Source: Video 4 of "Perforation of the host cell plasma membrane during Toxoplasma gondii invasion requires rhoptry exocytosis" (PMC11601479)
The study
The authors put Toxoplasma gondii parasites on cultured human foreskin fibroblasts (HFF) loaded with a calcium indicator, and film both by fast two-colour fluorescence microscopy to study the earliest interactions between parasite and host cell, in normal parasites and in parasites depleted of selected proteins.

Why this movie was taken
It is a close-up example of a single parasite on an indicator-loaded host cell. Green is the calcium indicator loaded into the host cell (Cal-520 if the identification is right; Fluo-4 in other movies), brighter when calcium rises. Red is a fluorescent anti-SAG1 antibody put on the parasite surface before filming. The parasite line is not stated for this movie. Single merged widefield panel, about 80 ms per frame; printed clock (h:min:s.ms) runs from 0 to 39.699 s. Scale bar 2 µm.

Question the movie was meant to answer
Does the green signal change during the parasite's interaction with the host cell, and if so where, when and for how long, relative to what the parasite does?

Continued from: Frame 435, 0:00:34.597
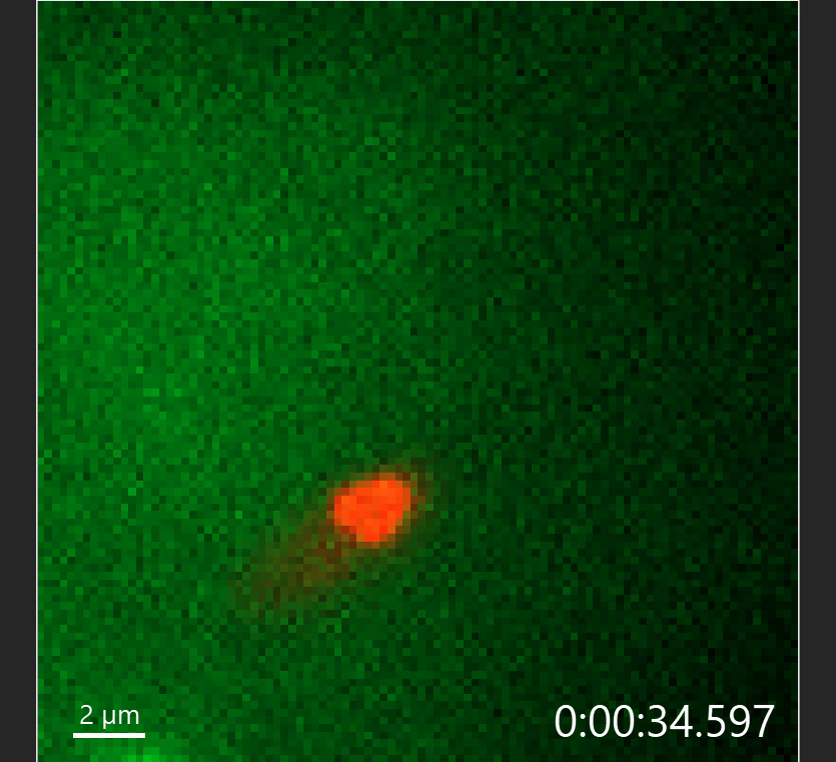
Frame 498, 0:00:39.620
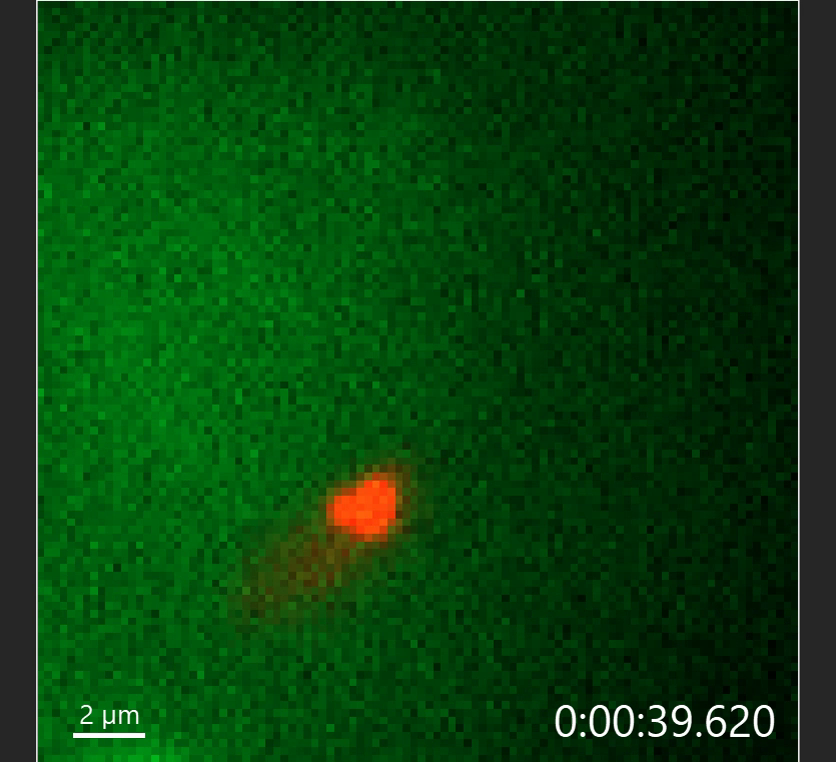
The tachyzoite has almost stalled as the recording nears its end, with entry unfinished. Its exposed rear advances only about 0.1–0.25 µm in 5 s, about 0.03–0.05 µm/s, and the bright part, now near 2 µm long, shrinks mostly in area. The dim entered part reaches about 0.1 µm farther and the boundary creeps forward by about as much. These shifts are all about one pixel or less, so gain inside and loss outside still agree within error. The parasite's widest part or nucleus may be held at the junction, the host surface may be resisting, or the motor may be failing; the frames do not separate these.

The exposed body now narrows toward the boundary, as expected if it is squeezed there. It remains densely labelled with anti-SAG1, consistent with antibody excluded at the junction.

The fibroblast stays at its calcium baseline. In this movie, host calcium rises once, at the apical tip, peaks a quarter of a second after onset and decays over about three seconds, roughly 7–12 s before entry becomes apparent. That order fits a brief breach at rhoptry discharge followed by a well-sealed entry, although neither rhoptry secretion nor the junction was labelled, and closure of the vacuole was not recorded.

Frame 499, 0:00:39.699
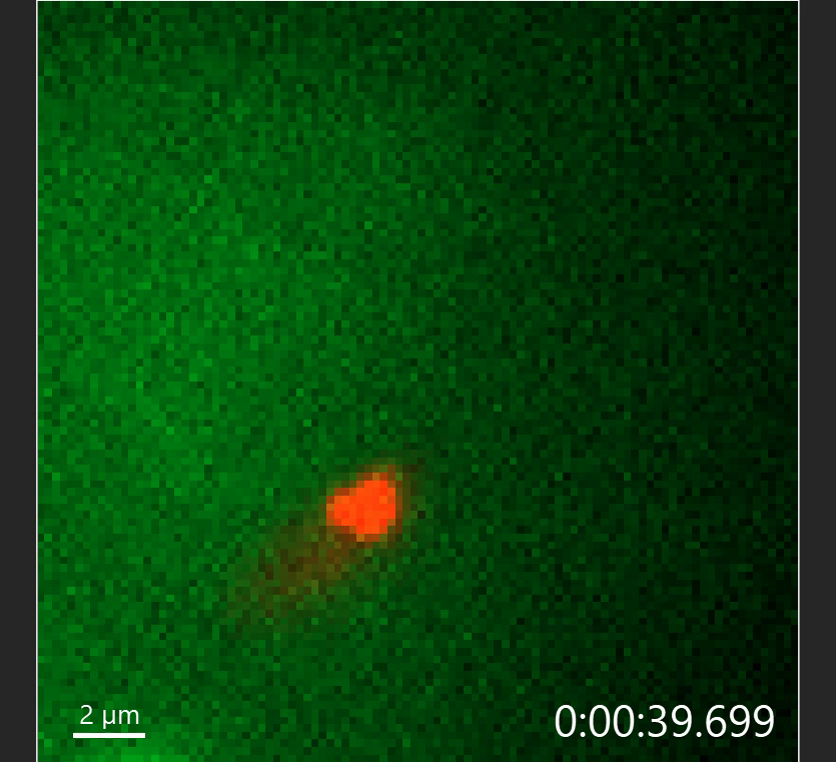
The tachyzoite does not visibly advance in this last 80 ms, and the fibroblast stays at its calcium baseline. At the recent pace of about 0.03–0.05 µm/s, the parasite would move less than 5 nm, far below one pixel of about 0.2 µm, so this stillness does not by itself show that entry has stopped. The SAG1-rich exposed rear and its narrowing toward the presumed junction are unchanged. The faint edge of the entered tip flickers by 0.1–0.2 µm from frame to frame, which is noise rather than movement.

The recording therefore ends with the parasite partly inside and nearly stationary, its vacuole presumably still open at the rear, and no second detectable host calcium rise. Whether it would have resumed and finished, or aborted, cannot be told from here.

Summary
A *Toxoplasma* tachyzoite engages a fibroblast with its apical end, probably breaches the membrane briefly, then pulls itself in through a boundary that behaves like a moving junction. It glides tip-first for about 2 s. At 2.312 s the host indicator brightens just ahead of and under the tip; the glow grows and spreads until about 2.55 s, reaching 6–8 µm or more, then decays with a time constant near one second and is almost gone by 5–6 s. A compact signal stays at the tip until roughly 8.5 s while the parasite holds its place. The body shifts posture and shortens slightly by 9.8 s, and entry is probable by 14.5 s. A dim SAG1-labelled part starts to show at about 14 s, is clear by 16–17 s and lengthens ahead of a nearly fixed boundary as the bright exposed part shortens. The rear's speed falls steadily from about 0.24 µm/s to 0.17, 0.14, 0.1, 0.05 and finally about 0.03 µm/s, and the parasite is only partly inside and nearly stalled at 39.699 s. This order fits known biology, in which rhoptry discharge precedes actin–myosin-driven entry, but secretion, junction and motor were all unlabelled.

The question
Yes: the host signal changes once, starting locally at the apical tip. It is at baseline at 2.233 s, rises at 2.312 s, is brighter and broader at 2.392 s and peaks at about 2.55 s. Near the tip it is down to half by 2.8 s, a quarter by 3.2 s and a tenth by 4.3 s; farther into the cell it lingers about a second longer. A sub-micrometre spot stays at the tip for about 6 s in all. The rise follows gliding contact and precedes apparent entry by about 7–12 s; no second local rise as large as about a tenth of the first is detectable up to 39.699 s. The movie answers where, when and for how long clearly for this one event. It answers the cause only partly: growth lasting about a quarter of a second fits the roughly 0.3 s conductance transient recorded before invasion in other work, where the linked calcium rise is influx from outside that needs rhoptry exocytosis (PMC12549902), but store release is not excluded here. In the same study's movie of a parasite depleted of NdP1, the host glow lasts many seconds, no lasting bright apical spot is evident and the parasite does not enter.

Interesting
1. The apical spot stays nearly level while host calcium falls several-fold around it, and outlives it by about 3 s. In two other movies of the study the spot strengthens for one to three seconds after the host peak, and in a third it moves ahead of the SAG1 boundary as the parasite enters. That favours indicator taken up at the parasite's apical end over leftover host calcium, though here a pocket of host cytosol beneath the tip remains possible. I am confident it persists, unsure where it sits. Loading the host with a calcium-insensitive dye as well, and imaging confocally, would separate dye transfer from calcium.

2. Entry decelerates progressively and nearly stalls about half-way to two-thirds in. The wide mid-body or the nucleus may be meeting a tight junction, host cortex may resist, or the motor may be failing; in other work motor-deficient parasites stall about when the nucleus reaches the junction (PMC6893294). I am fairly sure of the slowing, as several ways of placing the rear edge agree. Labelling the nucleus, RON proteins and host actin in 3D would test this.

3. Anti-SAG1 becomes brighter over the exposed rear while the entering part is dim. Stripped antibody may be packing there; rounding and defocus could contribute, and the late uniform look is partly display saturation. I am fairly sure of the change, less of the cause. Comparing total label over time in unsaturated data, and using monovalent Fab or genetically tagged SAG1, would test whether antigen, or only cross-linked antibody, is excluded.

